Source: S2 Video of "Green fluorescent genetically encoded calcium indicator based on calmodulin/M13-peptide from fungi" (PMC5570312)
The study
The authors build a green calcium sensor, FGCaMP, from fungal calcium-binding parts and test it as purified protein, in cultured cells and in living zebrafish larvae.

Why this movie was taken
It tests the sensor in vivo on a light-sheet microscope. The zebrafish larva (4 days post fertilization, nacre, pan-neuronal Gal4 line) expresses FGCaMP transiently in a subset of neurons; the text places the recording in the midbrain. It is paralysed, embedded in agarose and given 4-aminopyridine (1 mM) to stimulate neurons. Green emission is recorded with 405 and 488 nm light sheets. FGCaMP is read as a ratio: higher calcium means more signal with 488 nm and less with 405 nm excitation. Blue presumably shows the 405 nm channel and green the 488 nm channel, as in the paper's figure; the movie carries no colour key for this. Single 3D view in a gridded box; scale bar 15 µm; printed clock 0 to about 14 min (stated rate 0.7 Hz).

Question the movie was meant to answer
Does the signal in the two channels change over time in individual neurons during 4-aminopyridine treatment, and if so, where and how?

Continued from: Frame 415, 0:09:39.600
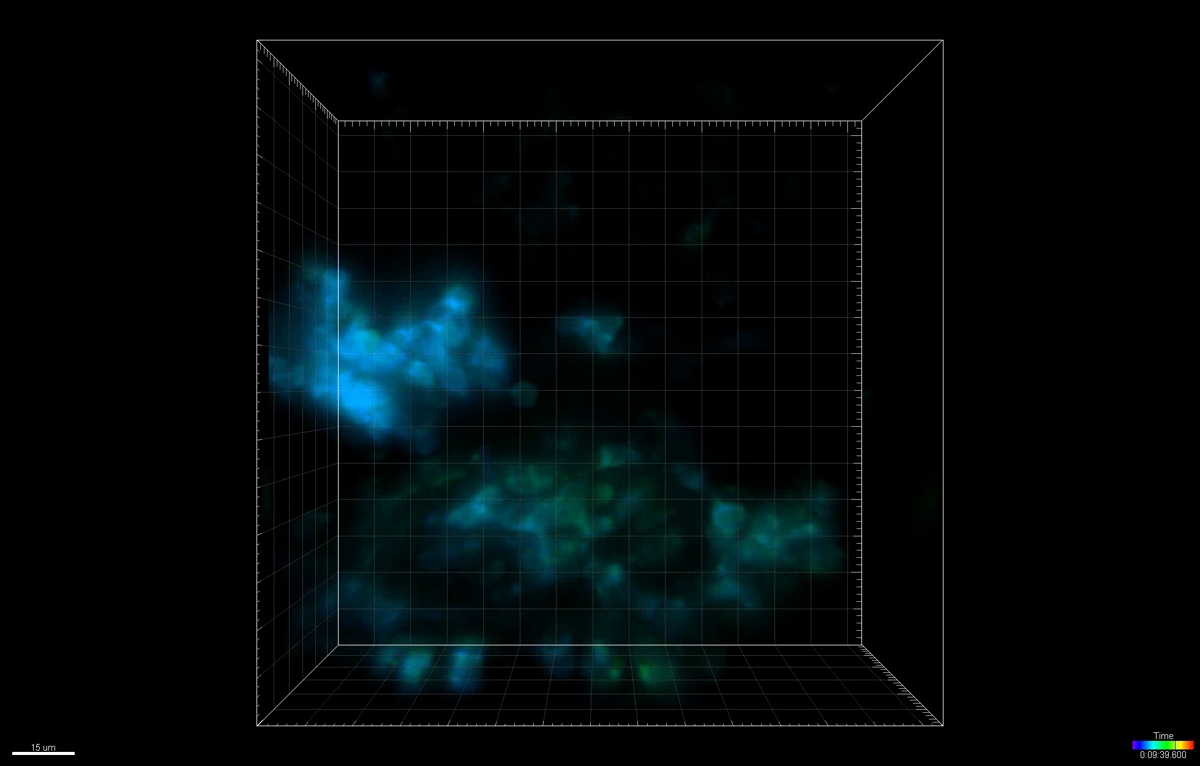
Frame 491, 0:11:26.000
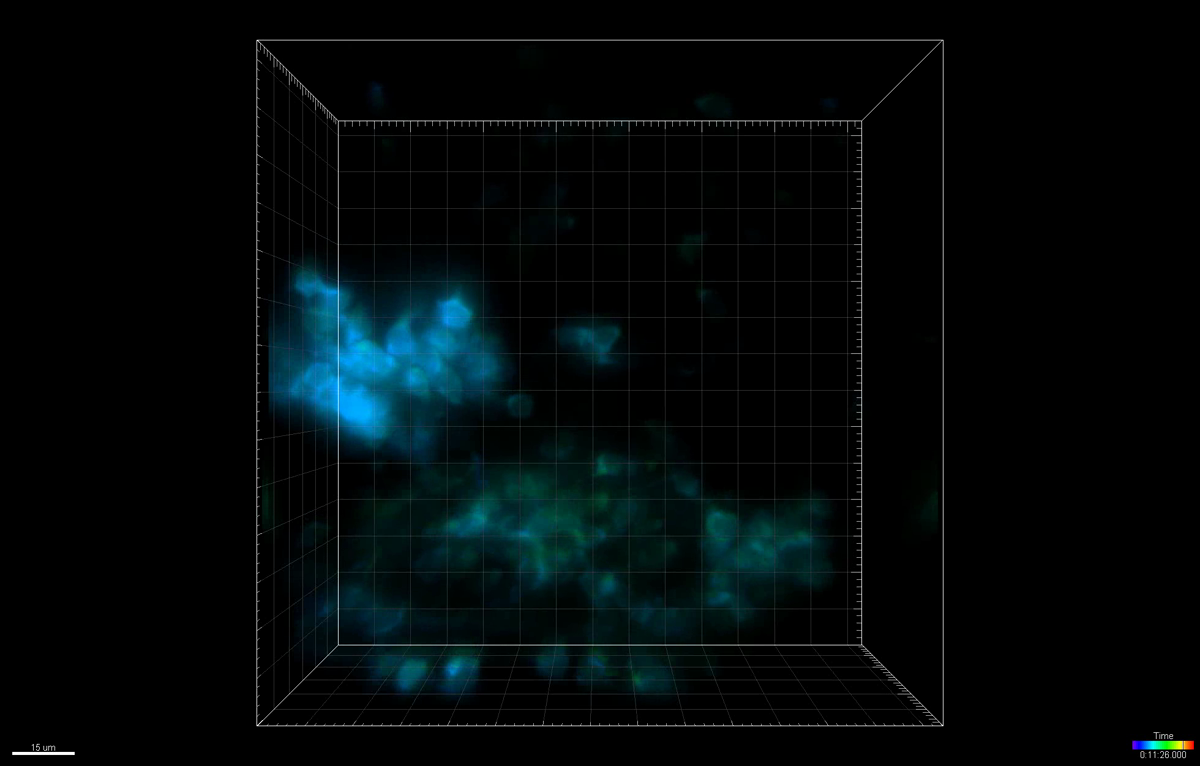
The midbrain network stays below burst threshold for another 106 s, with one neuron again producing the clearest calcium rise. The round neuron at the central cluster's upper margin, toward the flank group, stays at a steady low ratio until about 11:05. It turns strongly 488 nm-dominated at 11:07 to 11:08, then is mostly recovered by 11:26. This comes two minutes after its bout at 9:05, so 4-aminopyridine seems to drive it in repeated bouts, either through its own excitability or strong synaptic input.

Near 11:05 to 11:07 a small cell below the cluster also rises modestly, while most neighbours barely change, so any coupling recruits few cells. The lower cell raised at 9:39 has recovered by about 9:57. The lower-side patch keeps flickering, rising near 9:44, 9:52 and 11:02 at least as much as it did at 9:37.

The outlying group stays 405 nm-dominated, and its faint upper-edge gain disappears, making recruitment there at 9:37 unlikely. The central cluster's overall ratio is about the same at 11:26 as at 10:14, so local firing neither builds nor dies away.

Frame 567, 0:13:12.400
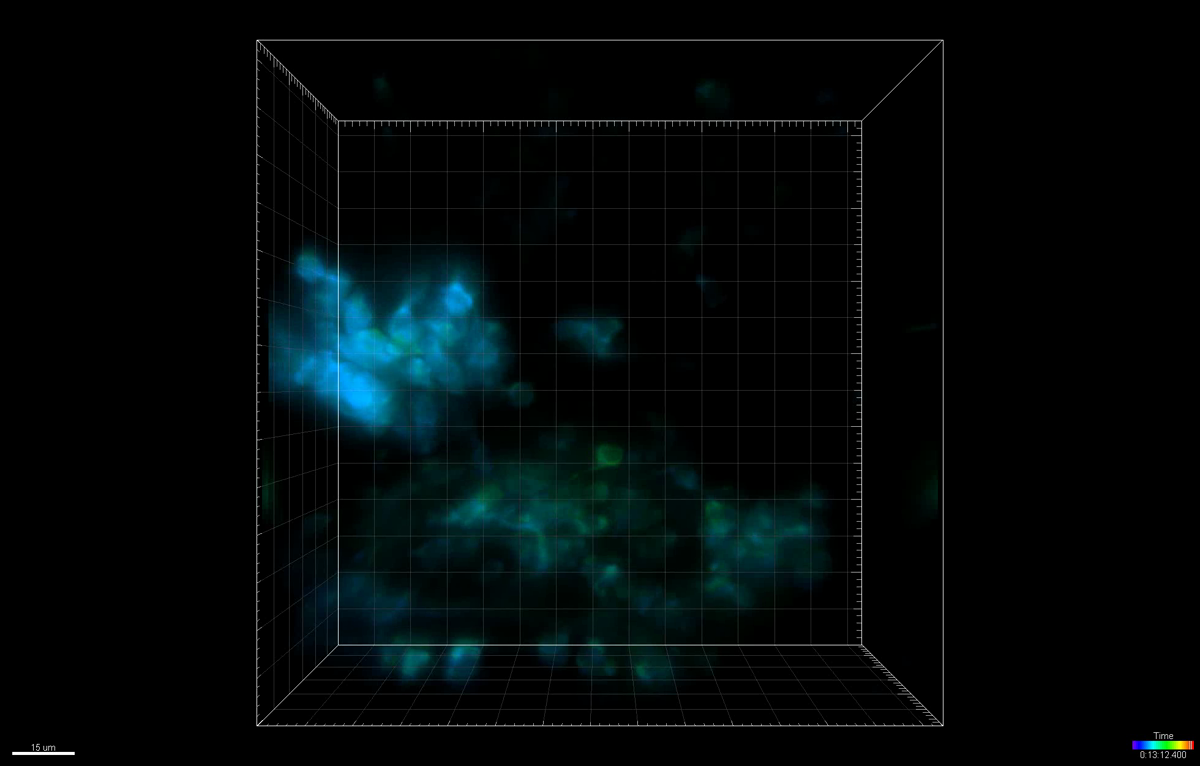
The midbrain network remains below burst threshold, while its most persistently active neuron fires in much closer bouts. The round neuron at the central cluster's upper margin turns strongly 488 nm-dominated at about 11:34, 11:43, 11:57 and 12:22, more weakly at 12:33 and again at 13:10. Each rise takes one or two volumes and falls by half within about 2 to 4 s. Before this, its bouts had come minutes apart. Repeated calcium entry and clearance argues against sensor exhaustion there; 4-aminopyridine probably keeps driving it through intrinsic excitability or strong synaptic input.

Other sites keep their own timing. The lower-side patch flickers near 12:01, 12:09, 12:18 and 12:35, between and around the neuron's bouts, and a cell below the cluster is raised from about 12:36 to 12:41 and again briefly near 12:51. No fixed order links these cells to the neuron, so independent firing is at least as likely as a weak relay.

In the outlying group, one soma rises modestly at 12:37 and falls by 12:54, and small 488 nm gains between somata at 13:12 hint at limited recruitment. The shared upper-edge 488 nm gain at 12:01 accompanies tissue displacement, so it is more likely a channel offset than calcium.

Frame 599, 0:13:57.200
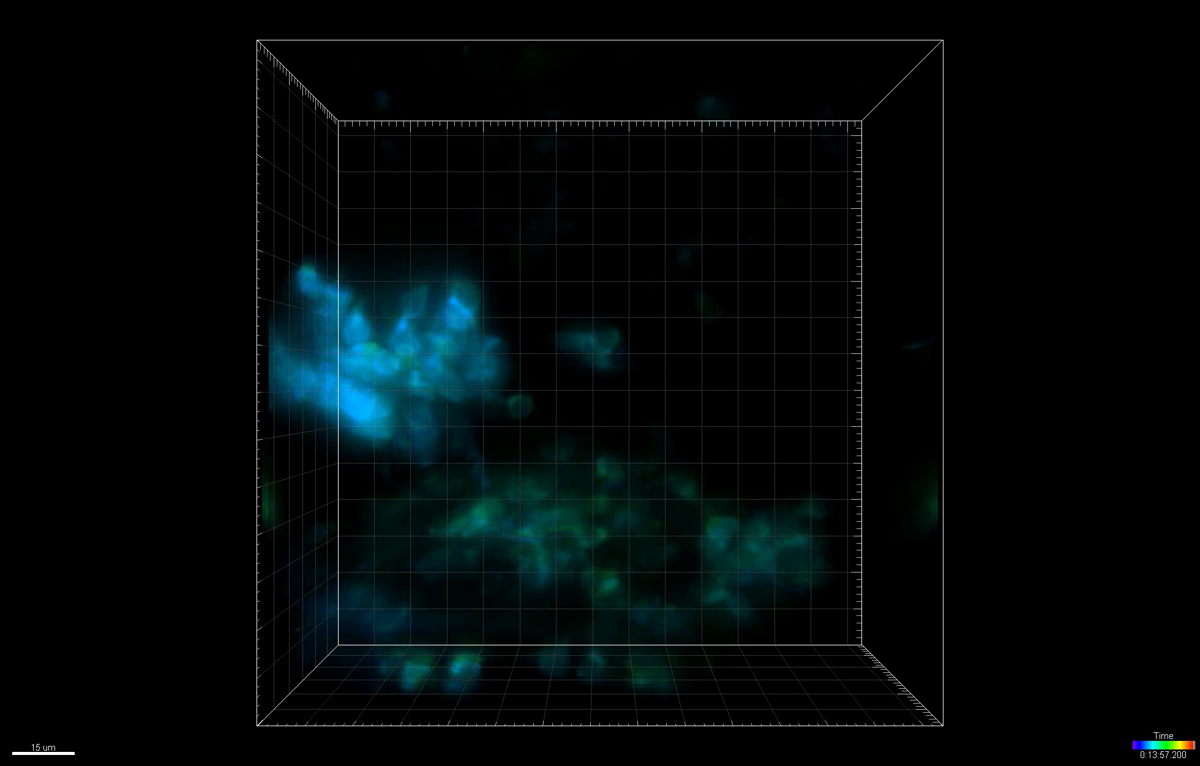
The round neuron at the central cluster's upper margin keeps firing in bouts about 16 s apart, while the midbrain network ends the recording below burst threshold. Its calcium, still falling at 13:12, is low by 13:19, jumps up at 13:26 and is held high for about 6 s, is partly recovered at 13:35, jumps again at 13:42 and is largely recovered by 13:50. These intervals lie within the range of the previous two minutes, so it is not speeding up further; the bout held at 13:26 probably reflects longer firing. 4-Aminopyridine probably drives it through short spike bouts, with pumps and exchangers clearing each calcium load within seconds. Intrinsic pacing or recurrent synaptic input could set the rhythm.

Its neighbours mostly follow their own timing: an upper-margin patch rises with the neuron at 13:26 but peaks near 13:35 as the neuron falls, and a cell below the cluster is raised near 13:38 and again at 13:57. Both observations fit weak coupling.

Small 488 nm gains between somata of the outlying group strengthen at 13:42, then weaken, so a few cells or processes may be admitting calcium. The cells newly outlined at this group's upper edge coincide with a roughly 3 µm drift and need not be active.

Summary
FGCaMP reports calcium entering midbrain neurons: binding lowers 405 nm-excited and raises 488 nm-excited signal, assuming the presumed channel colours. 4-Aminopyridine blocks voltage-gated potassium channels, which should prolong spikes and increase transmitter release. Most labelled neurons began 405 nm-dominated. At 12.6 s one round neuron at the cluster's upper margin switched first, and by 30 s much of the central cluster had followed. A faster surge from 46 s became a network burst peaking at 50 to 53 s. Most cells recovered over 15 to 20 s, but the outlying group needed until about 2:02. No second burst of that size followed. From 2:08 small groups rose and recovered at separate sites. Activity then built up, with partial synchrony at 5:02 and 5:43 and the cluster's highest later level at about 6:00, before declining again. The round neuron that had led fired repeatedly: 5:43, 5:58, 6:47, 9:05, 11:08, then nine bouts 8 to 36 s apart from 11:34 to 13:42, counting one small bout at 12:33 and partial overlaps as single bouts only where calcium fell between them. Pumps and exchangers probably cleared each load, while inhibition or synaptic depression may have limited spread; neither was measured.

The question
Partly. Signals clearly change in individual neurons, in opposite directions and reversibly. The best evidence is the round neuron at 12.6 s and in its later bouts, and the burst at 46 to 53 s with recovery by 1:35. Changes occur in the central cluster, in cells below it, in the flank group and, less often after the burst, in the outlying group. The movie does not show that 4-aminopyridine causes them: it has no untreated period or control larva, and the zebrafish tectum, part of the midbrain, is also active without stimulation (PMC6021757), so the small local events could be partly spontaneous. It gives no calibrated calcium values or spikes, and 1.4 s volumes hide synaptic order. The tissue drifts about 35 µm in all, sometimes separating the two channels for a volume, which makes weak changes at cell edges uncertain.

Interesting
1. The outlying group joined the burst late and recovered slowly, halfway back at about 1:21 against 1:06 for the central cluster. It may have weaker input, longer firing or slower clearance. The delay is fairly certain, its cause unknown. Faster imaging with voltage recording, plus measured decay after single evoked bursts, would separate these.

2. The neuron that switched first in the opening wave is, by position, shape and process, very probably the one that later fires repeatedly while most neighbours stay low. Its bouts change from minutes apart to seconds apart after 11:34. This suggests intrinsic pacing or strong private input; whether it can ignite the network is unknown, since its later bouts did not. Patch recording under glutamate-receptor blockers, or silencing this cell, would test both.

3. The central cluster, flank group, peripheral pair and compact patch look more 488 nm-weighted at 13:57 than at 0:00, whereas the outlying group changes least. Resting calcium may have risen, but the compact patch shifts smoothly without visible events after its recovery, while losing over half its 405 nm and about a third of its 488 nm signal. Uneven bleaching, background or changed depth is therefore at least as likely; confidence is low. Drift-corrected ratios, drug washout, drug-free larvae and a calcium-insensitive sensor would distinguish them.

